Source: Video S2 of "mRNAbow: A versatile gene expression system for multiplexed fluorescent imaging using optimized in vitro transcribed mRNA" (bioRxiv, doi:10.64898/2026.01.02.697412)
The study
The authors make synthetic mRNAs with different 5' caps and modified bases, deliver them to cultured cells, tissue slices and embryos, and measure the fluorescent protein made from them.

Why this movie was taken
It is part of the timing experiments in U-2 OS cells, a human cell line. The cells were transfected, using a lipid reagent, with capped mRNA containing 5-methylcytidine. The mRNA encodes mScarlet3-Sec61β, a fluorescent protein fused to a marker of the endoplasmic reticulum (ER). It is live-cell fluorescence imaging, in a single panel; the marker is shown in a black-blue-white colour scale, brighter meaning more signal. The printed clock runs from 0.00 to 16.00 h. The video legend instead says 12 h with a frame every 10 min, so the true frame interval is uncertain; it is also not stated whether 0 h is exactly the moment of transfection. Scale bar 100 µm.

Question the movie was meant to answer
How does the fluorescence of the encoded protein behave over time after mRNA transfection, where in the cells is it, and how do cells compare with each other?

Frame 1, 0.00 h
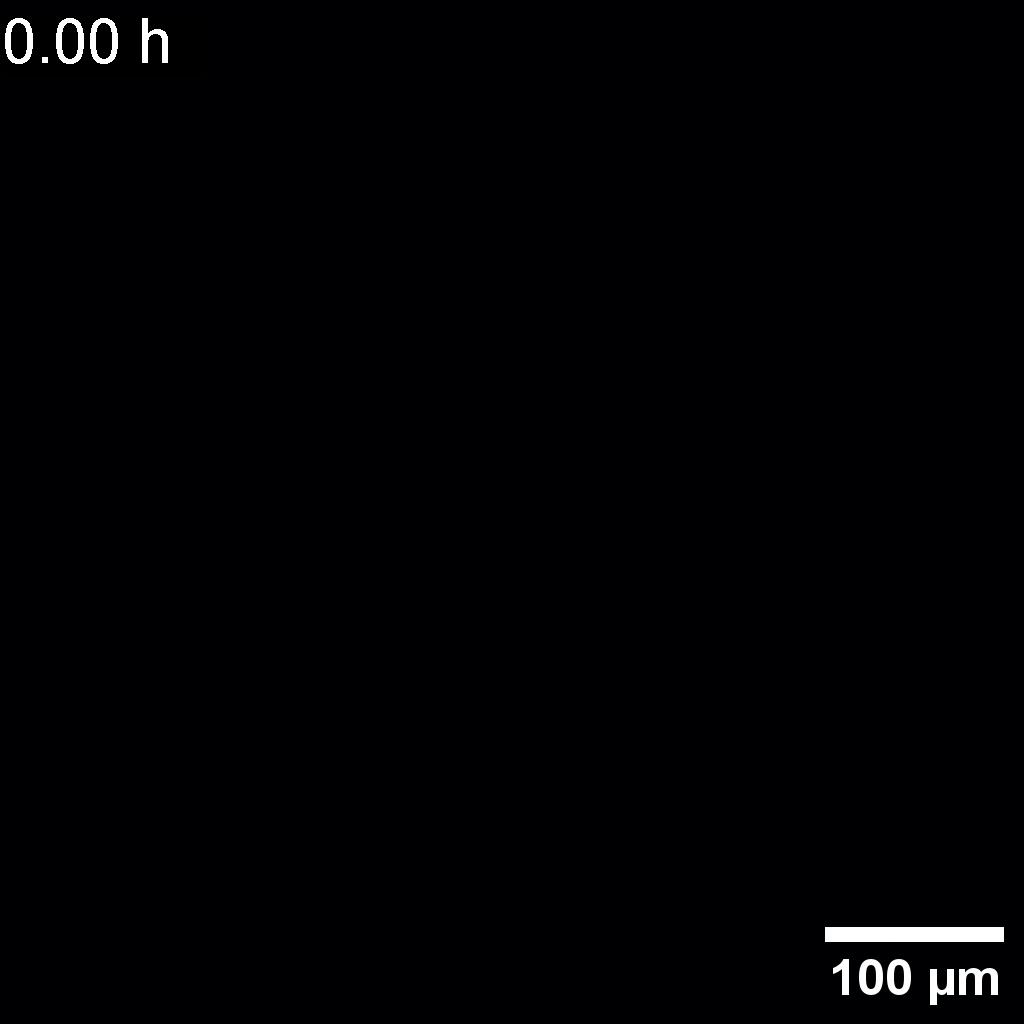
U-2 OS cells, a human osteosarcoma line, are being used here as translation machines for a message they did not transcribe. In other work, lipid-delivered mRNA mostly enters by endocytosis, and only a small fraction escapes endosomes into the cytosol. There the cap recruits initiation factors and ribosomes, with no need for nuclear entry, while 5-methylcytidine generally helps the RNA evade innate sensors. Sec61β is a small subunit of the ER translocon with a single membrane anchor at its C-terminal tail, so the finished fusion is normally inserted into the ER after translation, leaving mScarlet3 facing the cytosol. mScarlet3 must also fold and mature its chromophore, which takes roughly tens of minutes. Fluorescence therefore reports accumulated mature protein: synthesis minus degradation and dilution by division, trailing behind mRNA activity. The movie will test when signal appears, whether it marks the ER, and how unevenly cells express it.

At clock zero, the cells have no detectable mature mScarlet3-Sec61β: the field stays uniformly dark even after strong brightening, with no cell outlines from autofluorescence. The cells, having no other label, are simply invisible, and the mRNA does not fluoresce. The darkness cannot tell whether mRNA is still outside, trapped in endosomes, or already being translated below detection.

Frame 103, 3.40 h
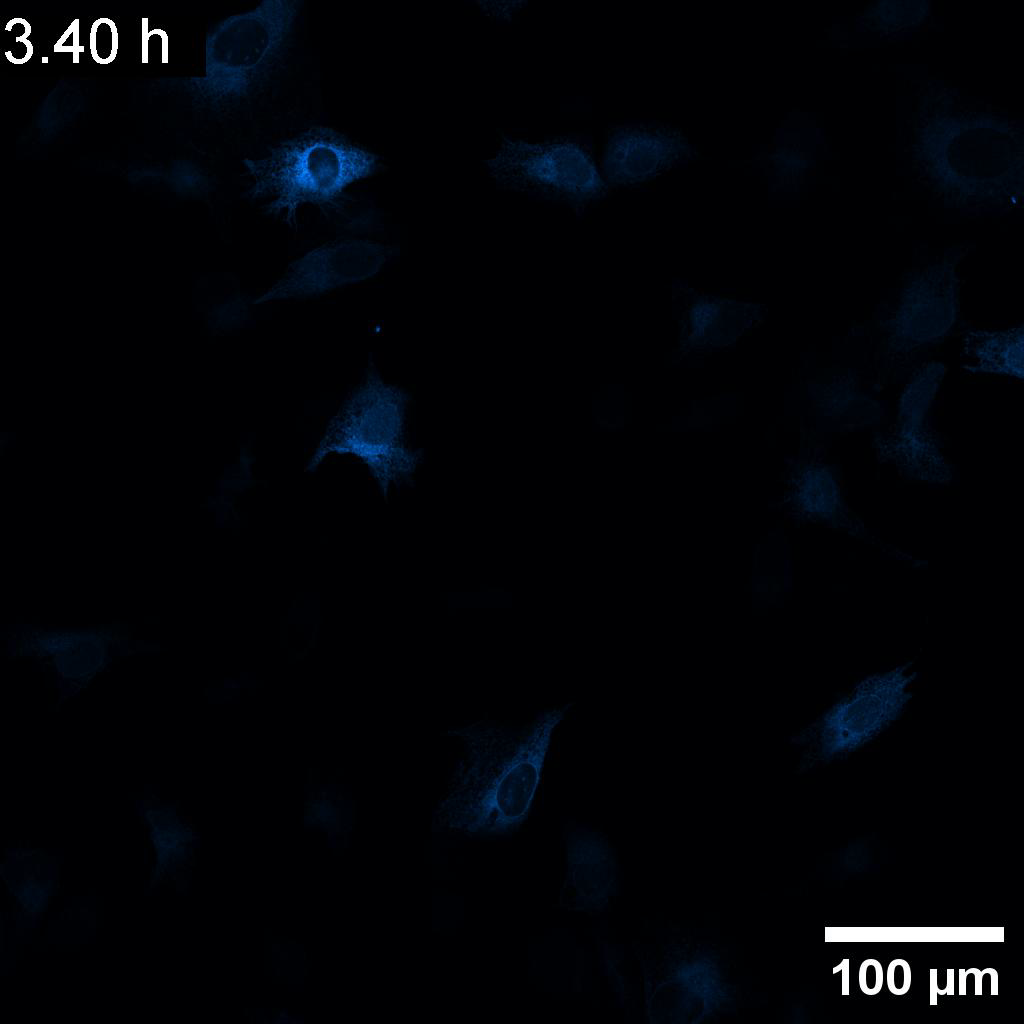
The cells are now translating the delivered mRNA and building up mature mScarlet3-Sec61β faster than they lose it. One cell becomes faintly visible by about 1.2 h, about ten by 2.3 h, and more than twenty by 3.4 h, while those already lit keep brightening. The delay probably combines uptake, endosomal escape, translation and chromophore maturation; the movie cannot separate these.

The protein is reaching the ER: the brightest cells show a fine cytoplasmic meshwork, densest around the nucleus, and a lit nuclear rim continuous with it around a darker interior. Unanchored fusion would be small enough to leak into nuclei. Haze over some nuclei may be ER above or below them, or protein not yet inserted.

Cells differ in both onset and rate, since the first visible cell is overtaken by a neighbour that appeared later, at about 1.8 h. Unequal doses of cytosolic mRNA, released at different times, are a likely cause, and a single-cell model of lipoplex-delivered mRNA reproduces such scatter (PMC4169511). Translation capacity and focus could contribute.

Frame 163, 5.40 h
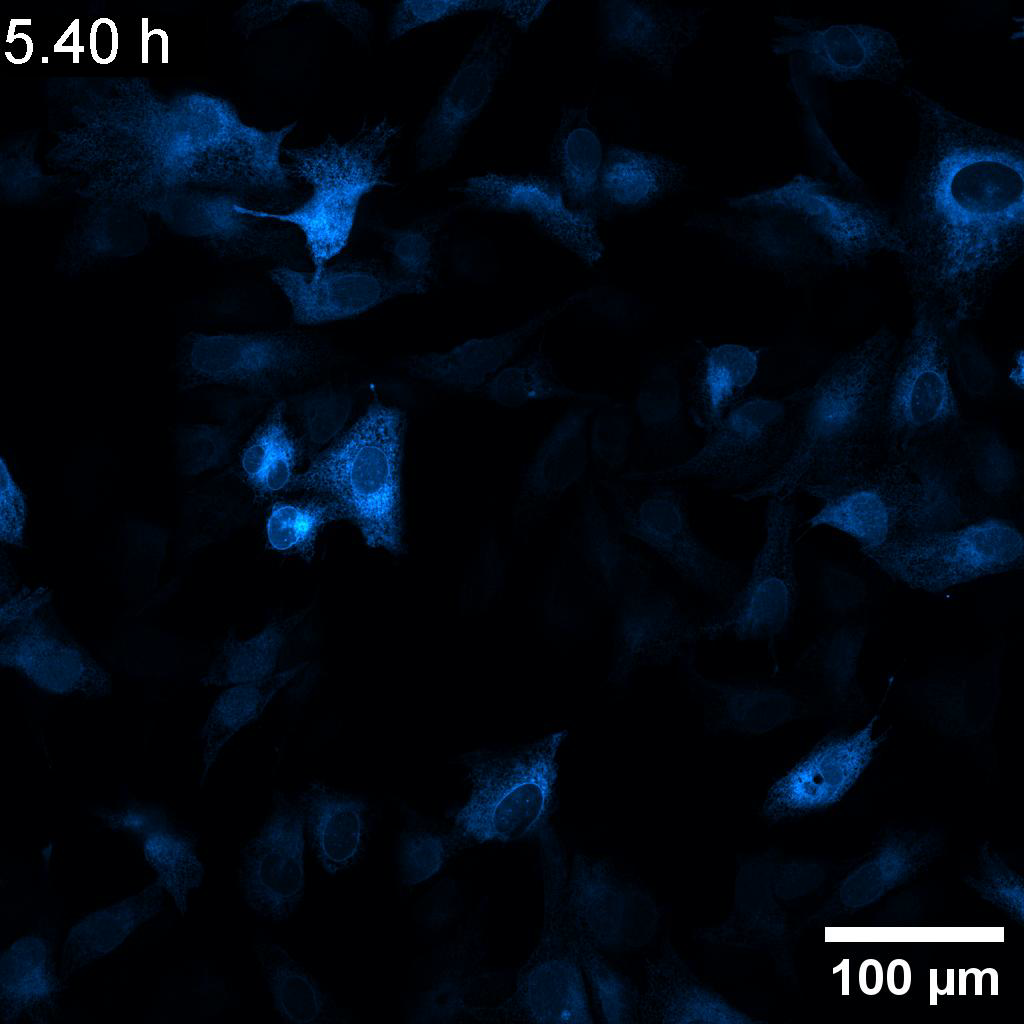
Translation is still outpacing loss in most cells, and the expressing population has grown: many more cells have crossed the detection threshold since 3.4 h. Most of the newcomers remain dim, so late onset and low rate often coincide, but not always. Two compact cells beside the large cell that lit up first were barely detectable at about 3.7 h, yet rank among the brightest by 5.4 h. The upper one holds two rimmed nuclei and is probably binucleate. The early leader, the neighbour that had overtaken the first cell, brightens more modestly while it moves and draws out long processes. This fits staggered, unequal mRNA release into the cytosol, although compact cells also concentrate ER into a thicker layer.

ER targeting keeps pace with synthesis. The network now reaches the periphery of spread cells, and many more nuclei carry a sharp rim, including one very large, probably polyploid, nucleus about 40 µm long. Dense signal beside the compact cells' nuclei is probably crowded ER; membrane stacking from overexpression cannot be excluded. Small spots inside some nuclear outlines may be nuclear-envelope folds.

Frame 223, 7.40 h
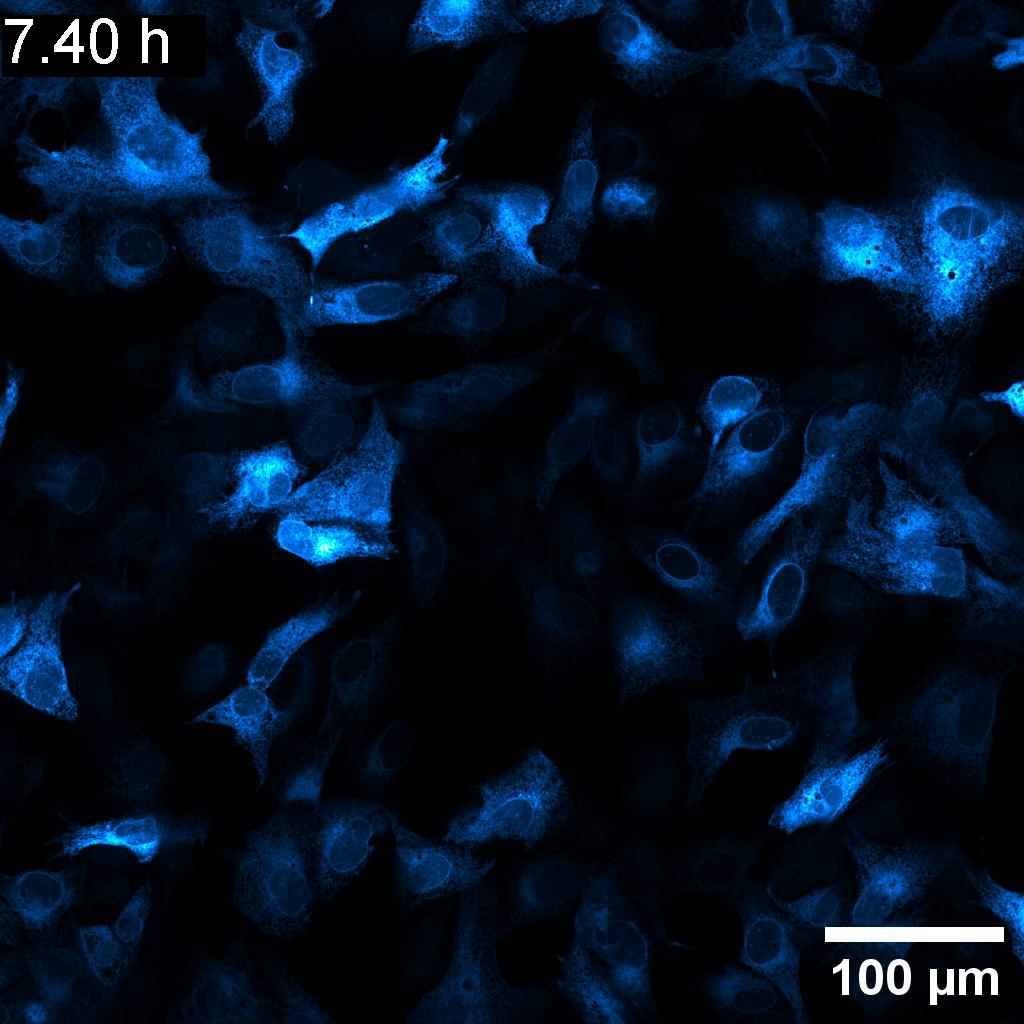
Synthesis still exceeds loss across the population: faint cells become clear and more cross threshold, so cytosolic mRNA is evidently still being translated, or recently made protein is still maturing. One dim cell near the lower-left corner divides while carrying the reporter. It rounds up at about 5.9 h with its ER in clumps around a dark centre, separates into two by 6.3 h, and by 7.3 h both daughters have spread, with ER networks and nuclear rims. Division therefore passes on existing protein and dilutes it. A brighter cell beside it rounds into a similar sphere by 7.0 h, probably entering mitosis too.

Cells no longer rise together. The large cell beside the compact pair stays level or dims slightly while those neighbours brighten; balanced production and loss, spreading or focus could explain this. The early leader brightens markedly but also draws its broad fan into a narrow spindle, so some gain is probably ER packed into a thicker body.

ER targeting holds: even weak expressers show sharp nuclear rims around dark interiors. In the bright pair that includes the large-nucleus cell, small round gaps interrupt the ER, perhaps vacuoles, swollen endosomes or lipid droplets; nothing ties them to transfection.

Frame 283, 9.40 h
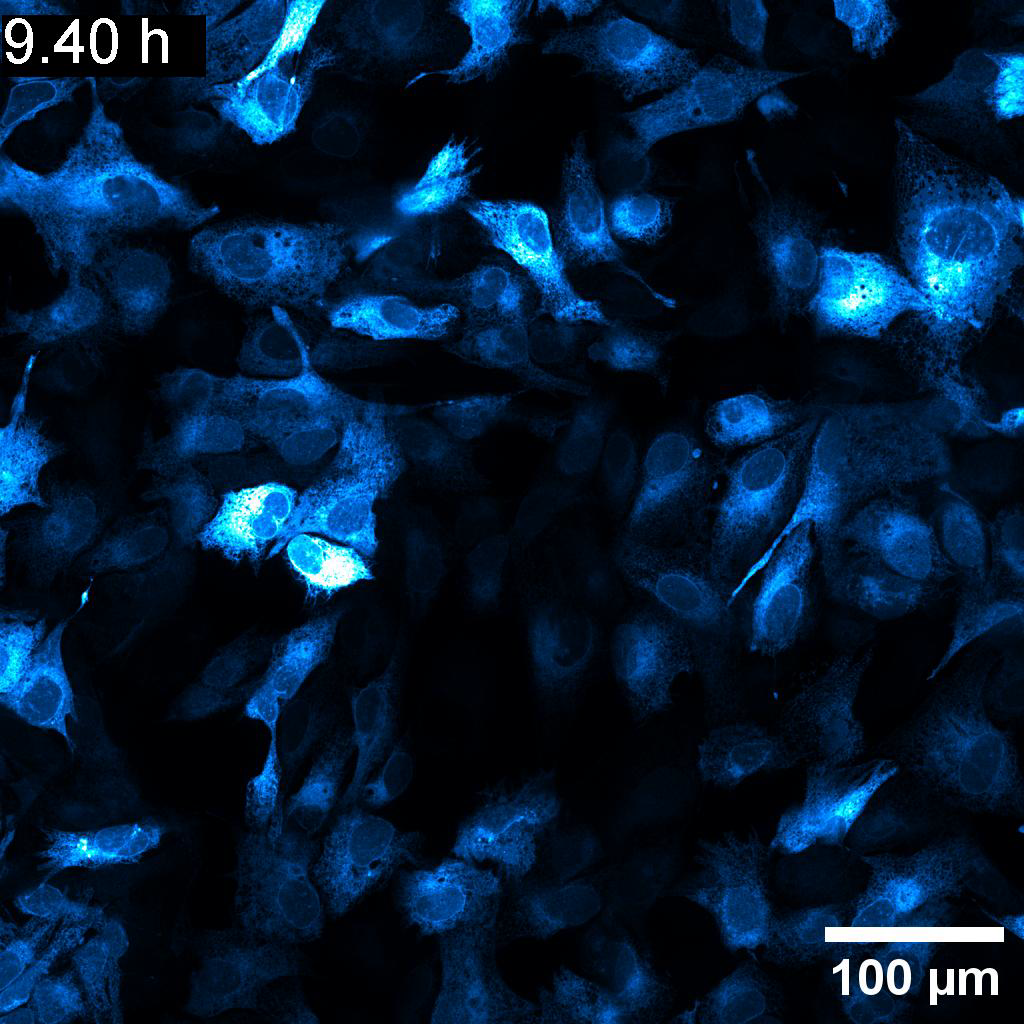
Translation still outpaces loss in many cells, and the gap between cells widens. The compact pair climbs to the top of the display range, so further gains there may be hidden, and the neighbour of the large-nucleus cell brightens as it draws in its edges, packing its ER more thickly. The large cell beside the compact pair stays nearly level, supporting a local balance of production and loss. Faint cells keep emerging, consistent with late or small mRNA doses.

Another dim cell, below the compact pair, divides: it rounds by 7.6 h, becomes two bodies at about 8.0 h, and by 9.0 h lies flat again as two adjacent daughters that still carry the ER marker. The cells therefore keep cycling under this protein load.

Several nuclei that had sharp rims now look filled with haze. Focus probably moved to ER sheets above or below the nucleus; protein inside cannot be excluded. The early leader's middle blurs while its ends stay bright, as if its body lifted from the focal plane, so its output cannot be read.

Beside these daughters, one of two touching cells moves its front away while its nucleus stays behind, drawing the ER between them into a thin neck. Round ER-excluding gaps appear in additional spread cells; their identity remains unknown.

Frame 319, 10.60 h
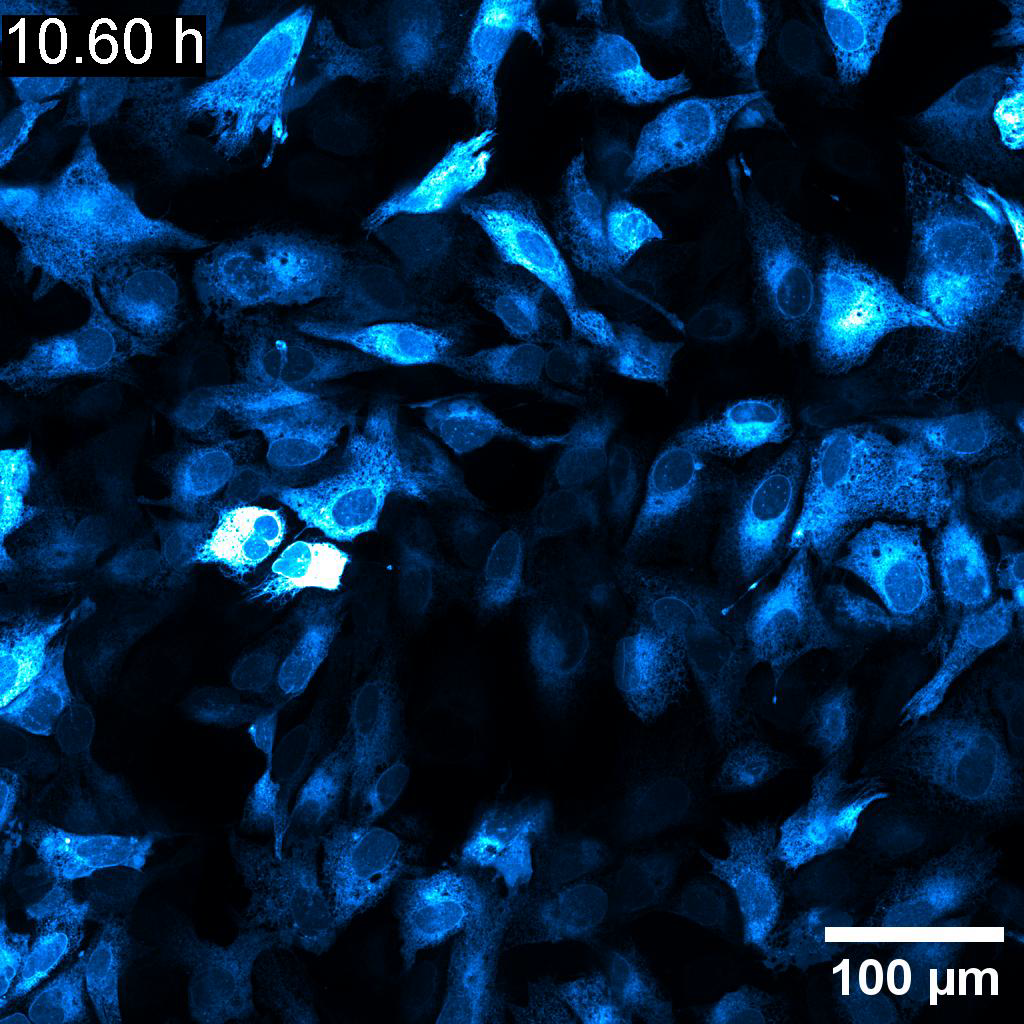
Many cells are still accumulating mScarlet3-Sec61β, although cell shape increasingly affects how bright they look. The compact pair now saturates much of its ER, hiding further gains. The large cell beside them brightens as it draws in, which weakens my earlier reading that its production and loss were balanced: continued synthesis, ER packing or both could explain the rise. Conversely, a bright cell near the upper edge opens into a broad fan and dims, probably as its ER thins, so dimming need not mean protein loss. A broad, faint cell across the field gains signal while remaining spread, better evidence of ongoing synthesis, though focus may contribute.

Several hazy nuclei regain sharp rims, supporting a focal origin for the haze. In one spread cell, ER-excluding gaps become conspicuous, then largely fade within an hour; they may be dynamic organelles or simply leave focus. Nearby, a protrusion thins to a strand with an ER-filled bulb, consistent with retraction.

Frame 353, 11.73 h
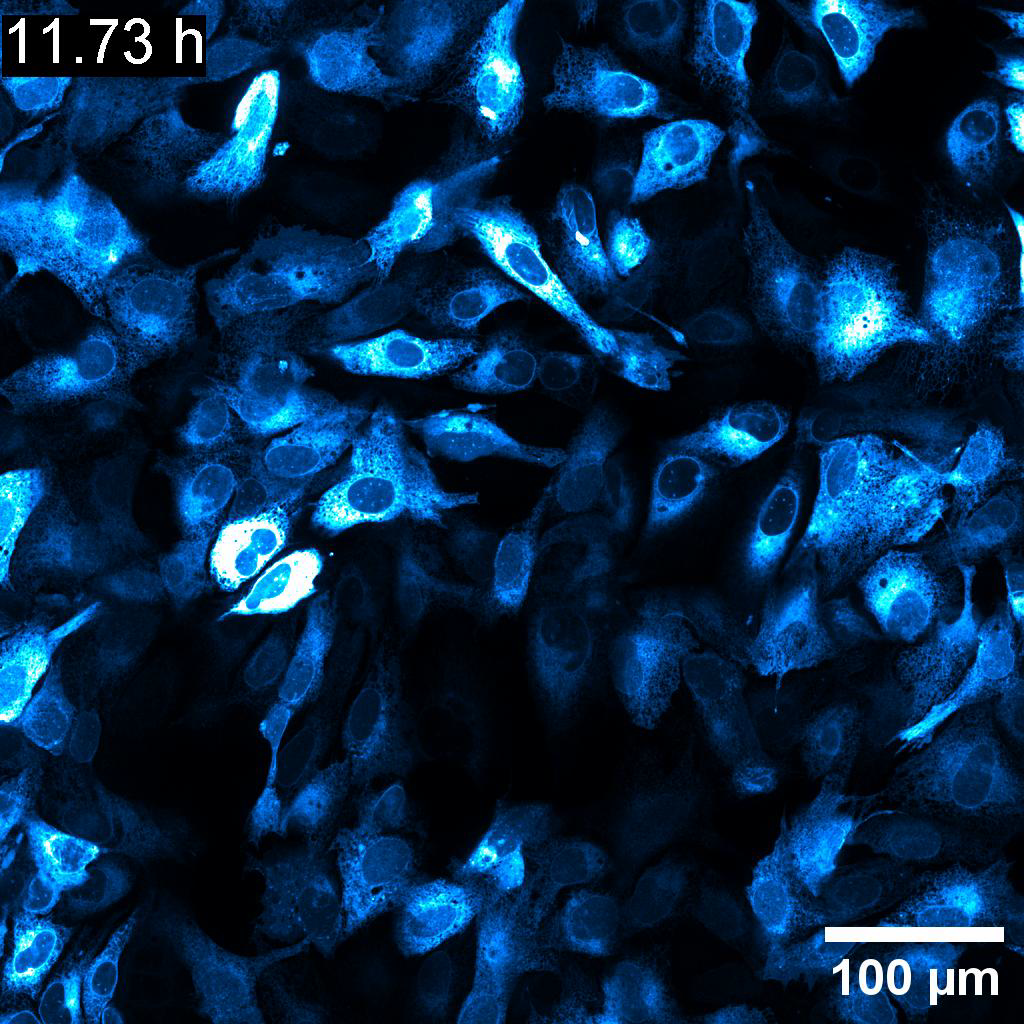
Synthesis still appears to exceed loss in many cells. The broad sheet-like cell across the field from the compact pair brightens while staying spread, which ER packing explains poorly. The large cell beside the pair also gains signal, but some of the general rise may be focal: several nuclei turn from hazy to dark with sharp rims around 11.2-11.4 h, again favouring ER above or below them over protein inside.

A dim cell below the compact pair, apparently one daughter of the division completed by 9 h, probably dies. At 11.2-11.4 h its ER network breaks into fine puncta and its nuclear outline shrinks, and little remains by 11.6 h. Its sister stays intact, so the loss is not focal.

The fan-shaped cell near the upper edge folds inward and becomes one of the brightest, supporting my view that its earlier dimming came from ER thinning. As it retracts, it leaves a small, apparently detached ER-filled remnant. A nearby spindle cell dims along its process while signal gathers around its nucleus.

One spread cell gains a saturated patch beside its nucleus within about 6 min, near 11.4 h. That is too fast for new synthesis alone. As its nuclear rim sharpens simultaneously, dense ER or a protein cluster probably came into focus. The compact pair remains saturated.

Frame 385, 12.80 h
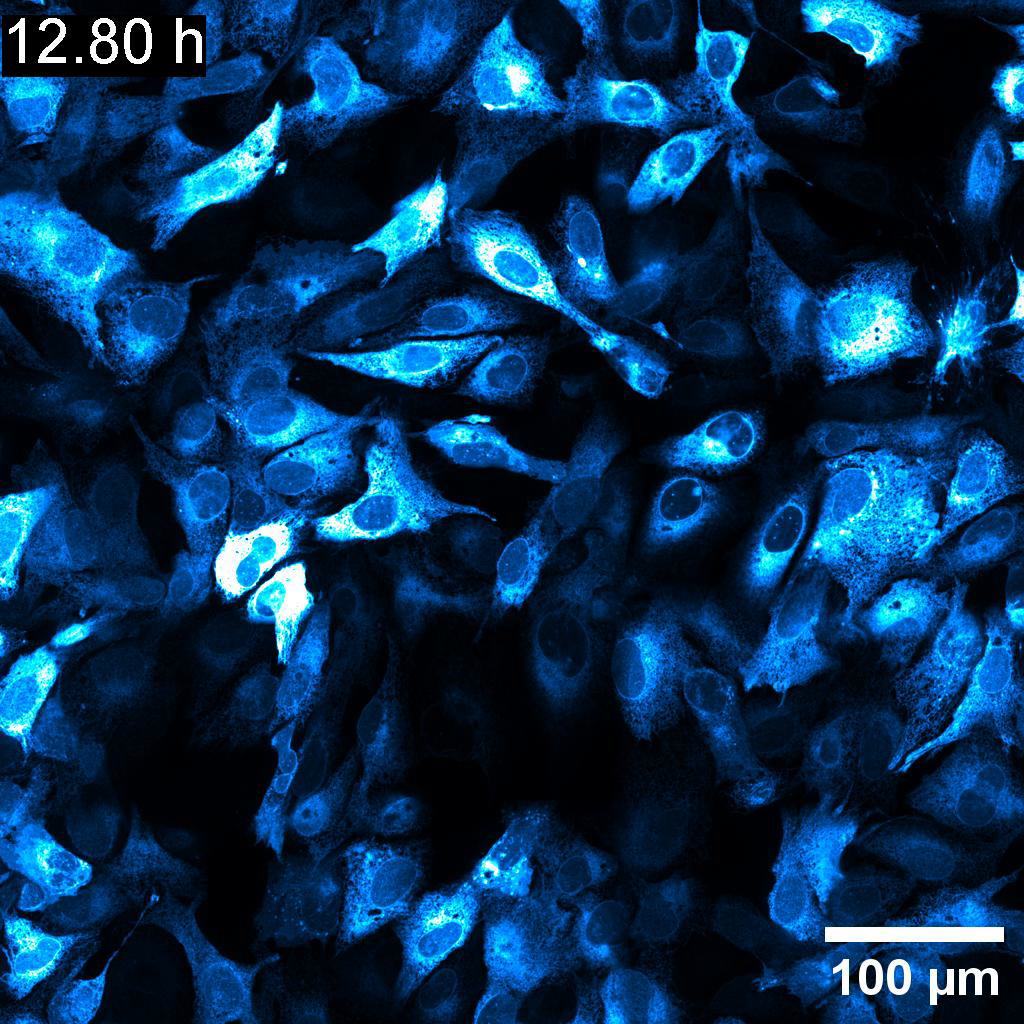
Most cells keep accumulating mScarlet3-Sec61β, the field average rising about as fast as before, but three cells now fail or collapse. A moderately bright cell to the left of the early expressers breaks its ER into puncta from about 11.77 h, and within some 8 min its nucleus shrinks from about 22 to 13 µm and fills evenly. It then fades to almost nothing by about 12.6 h. A bright compact cell in the upper middle shrinks to a ball at 12.3 h, breaks into fragments by 12.5 h and vanishes by 12.6 h. Both probably died with membrane breakdown, because neither ER thinning nor mRNA decay erases an anchored protein in minutes; detachment may contribute. Moderate and bright cells fail while brighter ones survive, so reporter load alone is a poor explanation.

The spread cell with the very large nucleus collapses from 12.3 h into a small spiky body, leaving fine ER-containing strands; mitotic rounding, death or detachment could explain this.

The cell with the thin ER neck threads its nucleus into it: by 12.0 h the rim is drawn into lobes, with no visible break.

The upper cell that had folded inward elongates and loses peak brightness, consistent with ER spreading. One member of the compact pair extends a ragged process, yet both remain largely saturated.

